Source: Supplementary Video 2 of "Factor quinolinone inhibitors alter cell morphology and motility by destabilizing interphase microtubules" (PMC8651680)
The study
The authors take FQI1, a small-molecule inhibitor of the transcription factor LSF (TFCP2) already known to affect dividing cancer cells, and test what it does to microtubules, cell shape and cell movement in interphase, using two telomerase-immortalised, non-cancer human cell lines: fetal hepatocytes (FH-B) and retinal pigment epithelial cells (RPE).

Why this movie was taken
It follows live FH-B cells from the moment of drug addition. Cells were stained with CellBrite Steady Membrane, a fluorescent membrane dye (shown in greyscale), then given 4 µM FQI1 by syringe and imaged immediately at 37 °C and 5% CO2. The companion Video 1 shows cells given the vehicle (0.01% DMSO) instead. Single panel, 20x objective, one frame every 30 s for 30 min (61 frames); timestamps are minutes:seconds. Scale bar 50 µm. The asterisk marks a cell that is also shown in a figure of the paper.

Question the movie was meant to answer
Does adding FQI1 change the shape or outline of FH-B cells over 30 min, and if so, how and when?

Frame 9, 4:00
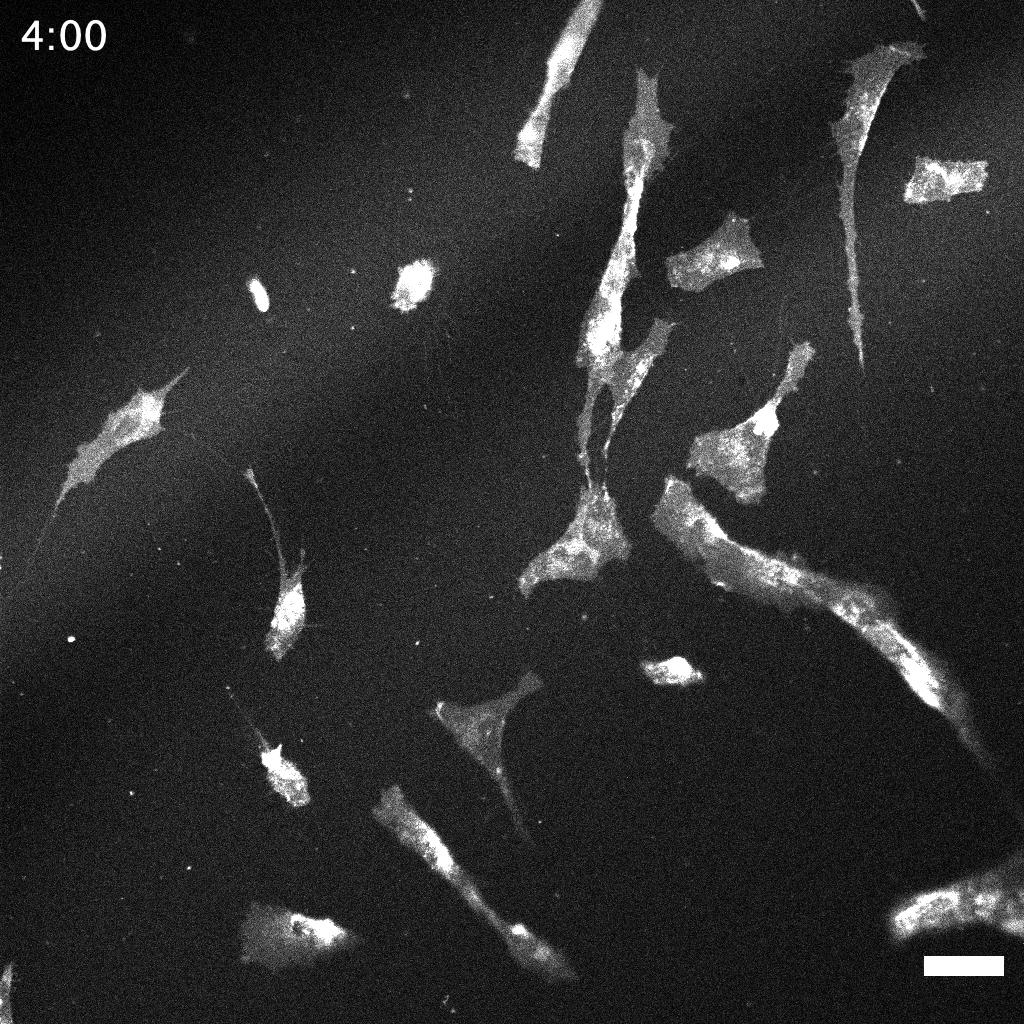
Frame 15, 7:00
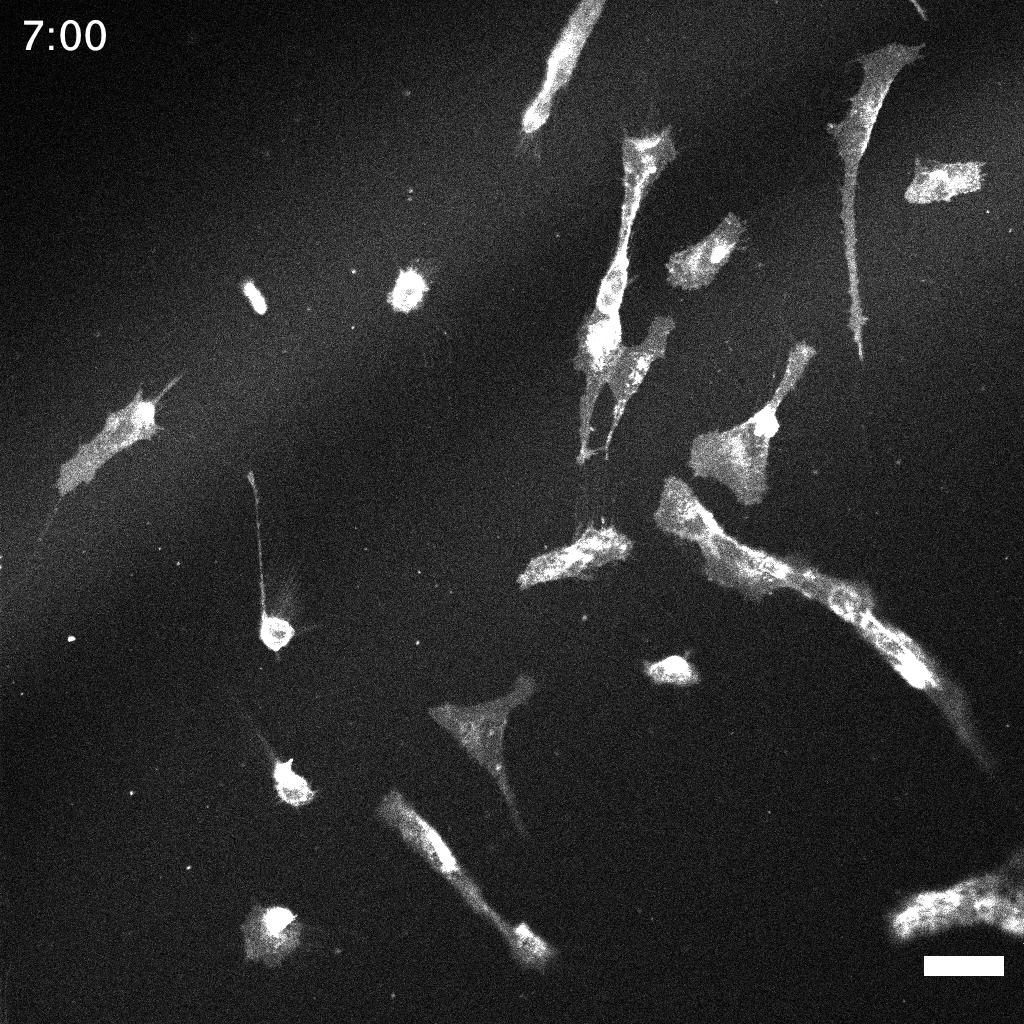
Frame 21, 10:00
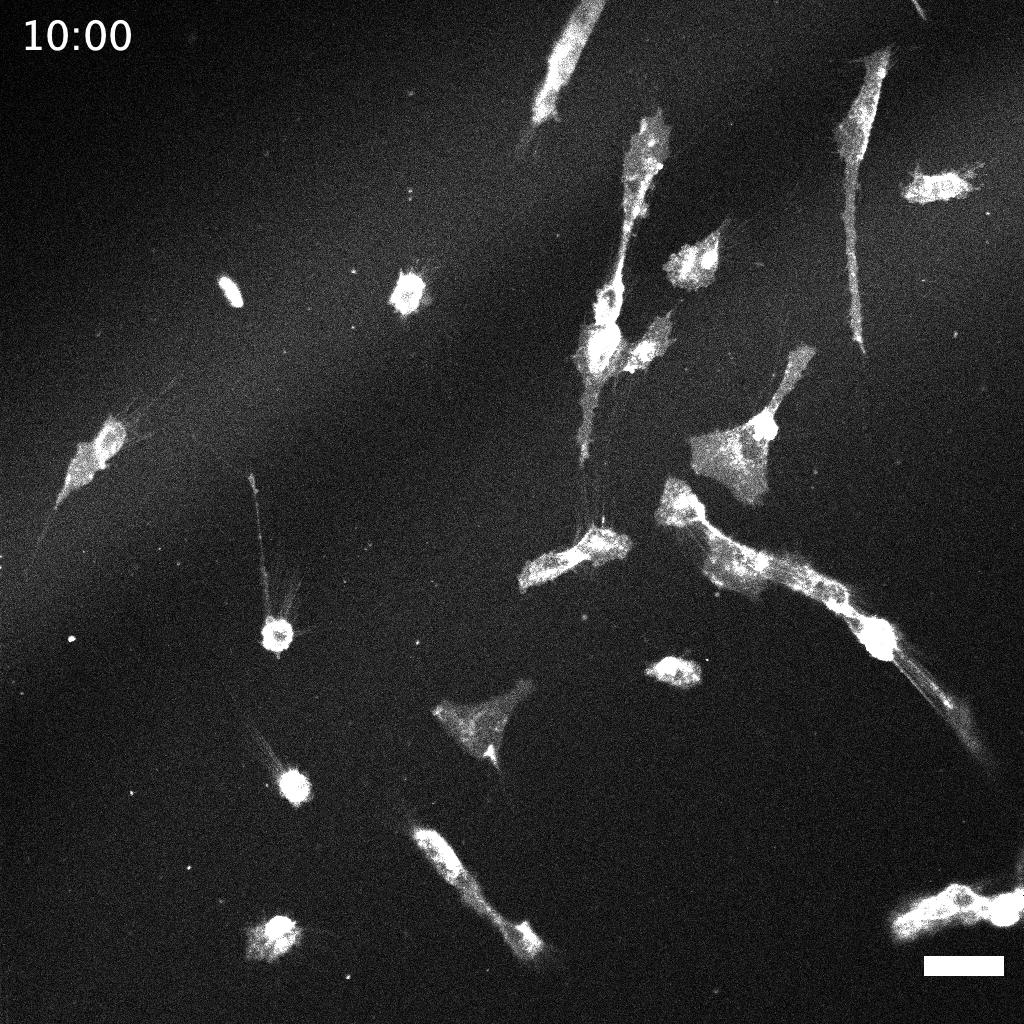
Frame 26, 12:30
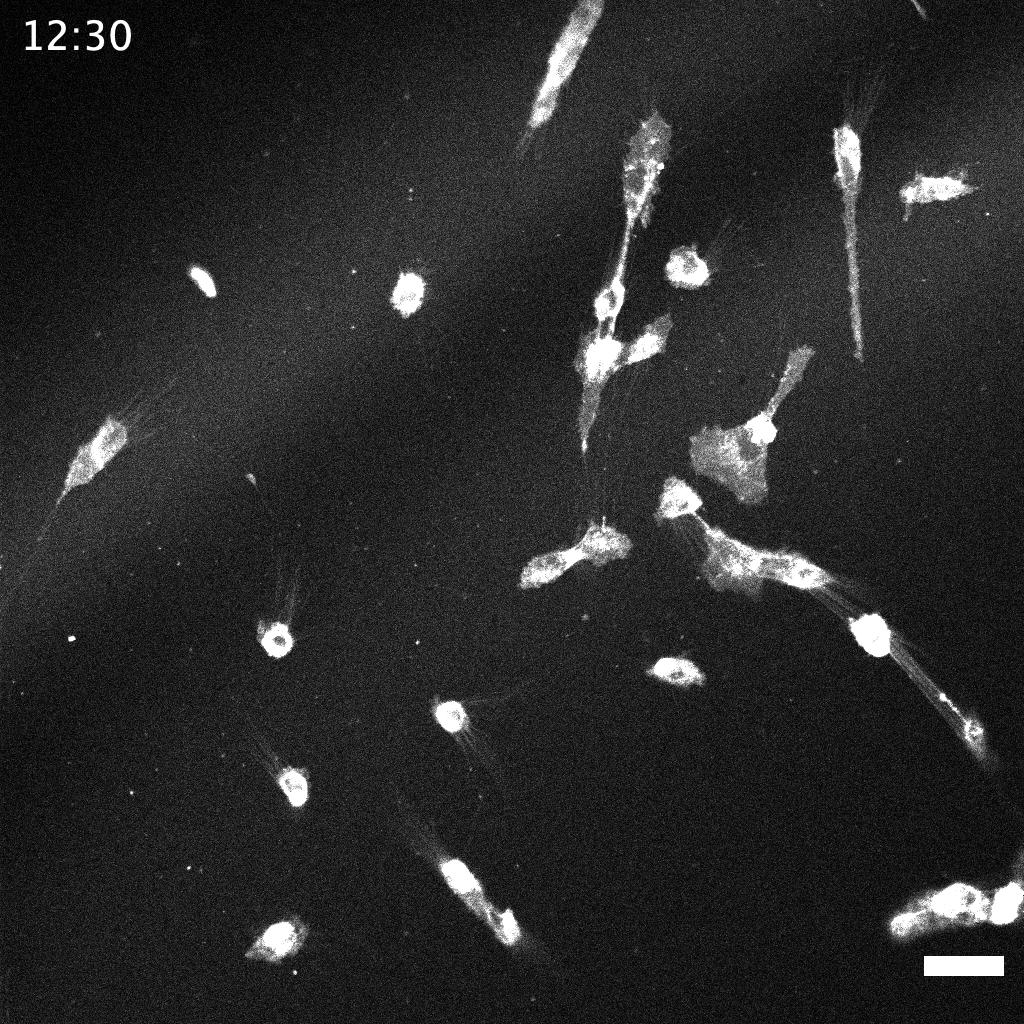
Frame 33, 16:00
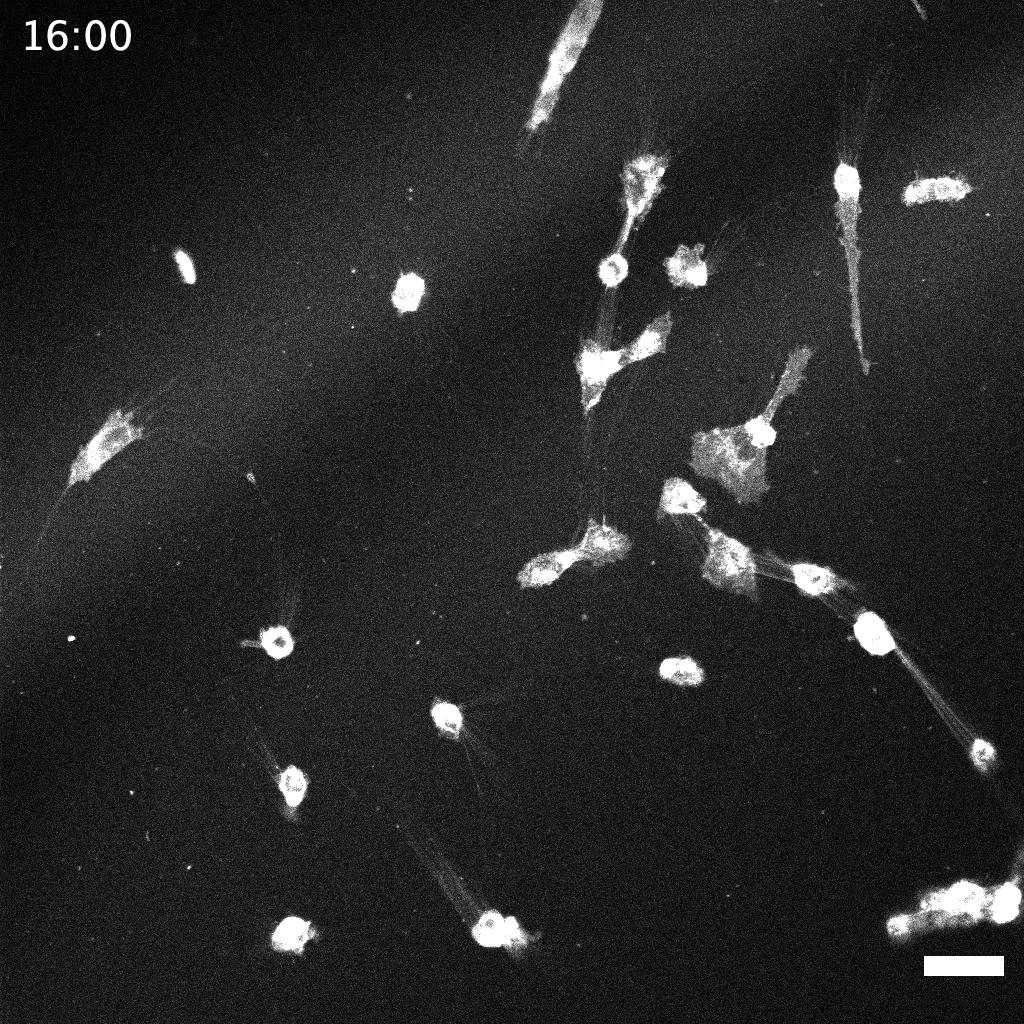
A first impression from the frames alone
Tail shortens, then re-extends while the opposite end collapses. Seen: the tail tip draws in slightly up to about 9:00-11:00, then reaches outward again by roughly 15-20 µm (my estimate from the contact sheets) by 13:30-15:00, overlapping the collapse of the broad upper end. The body then slides toward this tail. The notes treat the tail as simply kept and anchored. Inference: the former rear may become the new front (polarity reversal), or cytoplasm squeezed from the collapsing end may push the tail outward. Retraction of one end promoting protrusion elsewhere is known in fibroblasts, but here it happens during drug-induced contraction, when microtubule support is supposedly being lost.

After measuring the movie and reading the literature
A cell's tail shrinks, then grows back
After a microtubule-disrupting drug was added, the thin tail of one long liver cell shortened by about 11-12 micrometres, then grew back 13-19 micrometres along the faint thread it had left behind just after the cell's other end collapsed, but whether the collapse caused the regrowth is not shown.

What cannot be shown comes first. Nothing in this movie can test cause, and the one order test available went against collapse of one end triggering growth of the other: that order holds in 1 of 3 treated cells with a regrowing end.

The observation itself is real, in one cell. The slender cell's tail shortens by about 11-12 µm, mostly between 7:00 and 8:00, rests about 3 min with one small failed attempt, and between 11:00 and 14:00 grows out 13-19 µm depending on threshold, then holds at or just beyond its starting place. Drift, sideways bending and display effects are too small to explain this. The opposite end collapses fastest from 9:30 to 11:30, after the tail's retraction and just before its regrowth, and the body then slides towards the tail.

The first reader suggested that an apparent advance might be a faint fibre brightening. A fibre is there, and the tip follows it, but the front moves, is wider and brighter, and ends as a paddle.

Squeezed cytoplasm is not supported by the dye: the distal tail thins during regrowth, tail signal does not rise, and swelling near the body starts only as regrowth finishes. Pressure without dye movement is untested.

How general is it? Among 12 treated cells or groups traced, 3 show an end that withdraws and visibly re-protrudes: the slender cell, the left cell (about 20 µm) and the bottom-left cell. In the last two the new protrusion comes before the other end withdraws. Several other treated cells lose one end without far-end growth. In 10 vehicle cells or ends I confirmed none, but the tracker gave threshold-driven hits there, only one of which I checked by eye, and it missed the known slender-cell case. So drug specificity is not established. Vehicle cells also extend processes without the drug, and a vehicle end can collapse with no obvious growth elsewhere.

I therefore favour local re-protrusion along the cell's own fibre, with end-to-end coupling a minority reading. Polarity reversal is unproven because the tail only regains its place.

The paper describes protrusions retreating, blebbing and later oscillatory movement, not this; I viewed Figs 3, 5, S2 and S3 and searched text and legends. The nearest paper opened reports local retraction and frequent direction changes after microtubule loss in dendritic cells. What is left as new is one FQI1-treated example.

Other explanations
1. Collapse of one end triggers growth of the other (polarity swap, distal Rac or released tension): about 20%. For: regrowth starts within 1-2 frames of the steepest collapse, and the body then moves tailward. Against: reverse order in 2 of 3 cells. Several other treated cells lose tens of µm at one end with little regrowth at the other (midtail, small-left and upper-mid cells). A vehicle cell's end collapses with no obvious far-end growth.
2. Cytoplasm squeezed into the tail: about 10%. Against: total tail dye flat to falling (about 127 to 118 thousand, frames 19-32); the segment at y 310-330 thins 14.4 to 10.7 px; widening near the body only begins at frames 28-31. Against that reading: membrane dye does not measure volume or pressure, so pressure transmission is not excluded.
3. Elastic recoil or passive refilling along an anchored fibre: about 8%. For: stops near its old position. Against: pause of about 3 min, small overshoot, paddle.
4. Drift, straightening or display artefact: about 2%.
Note: protrusion itself needs no drug; a vehicle process extends more than 20 µm.

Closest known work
Nearest opened: PMC7265309 (passages). Same: microtubule depolymerization promotes local retraction, and nocodazole-treated dendritic cells in linear channels frequently change direction. Differs: leukocytes, confinement; here one spread hepatocyte tail returning along its own fibre.
PMC7153896 (passages): untreated cells on lanes compact at one end and repolarize to the other. It cites PMC4246331 (Zhang, Guo, Wang 2014) for 'striking oscillations upon depolymerization of microtubules' on lanes; that paper could not be opened, so known second-hand only.
PMC13279283 (passages): Rho contraction triggers distal Rac; candidate mechanism for rival 1, no microtubule drug in the passages read.
PMC10165398 (passages): rounding cells leave retraction fibres; mitotic cells keep adhesions that guide respreading. Same re-use of attachments, different trigger.
Left as new: one FQI1-treated, unpatterned cell showing the sequence at 30 s resolution.

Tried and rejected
Regained-area maps: many patches were moving cell bodies, debris or the timestamp; used only to find candidates; Video 1 list was cut off.
End-tracker on 12 treated and 10 vehicle cells or ends: failed on the slender cell. Hits not counted: bottom pair (cells coalescing), asterisk cell (8.8 µm slow change after rounding, no opposite retreat; doubtful), bottom-left cell's left end (8.8 µm, frames 7-15, dim edge near threshold; by eye its left margin hardly moves).
Vehicle hits exist and go against a clean contrast if taken at face value: asterisk (23/24 µm), longup (37/15), rsm (21/17 and 15/11) and bottom-right (11/28 with 31 µm opposite retreat). The first three traces flicker or jump at threshold in the kymographs; bottom-right was checked by eye and its left end stays put while a bridge withdraws. longup and rsm were not separately re-viewed, so vehicle absence is provisional.
Geodesic tip distance in vehicle failed. First scale estimate of 72 px was too short.

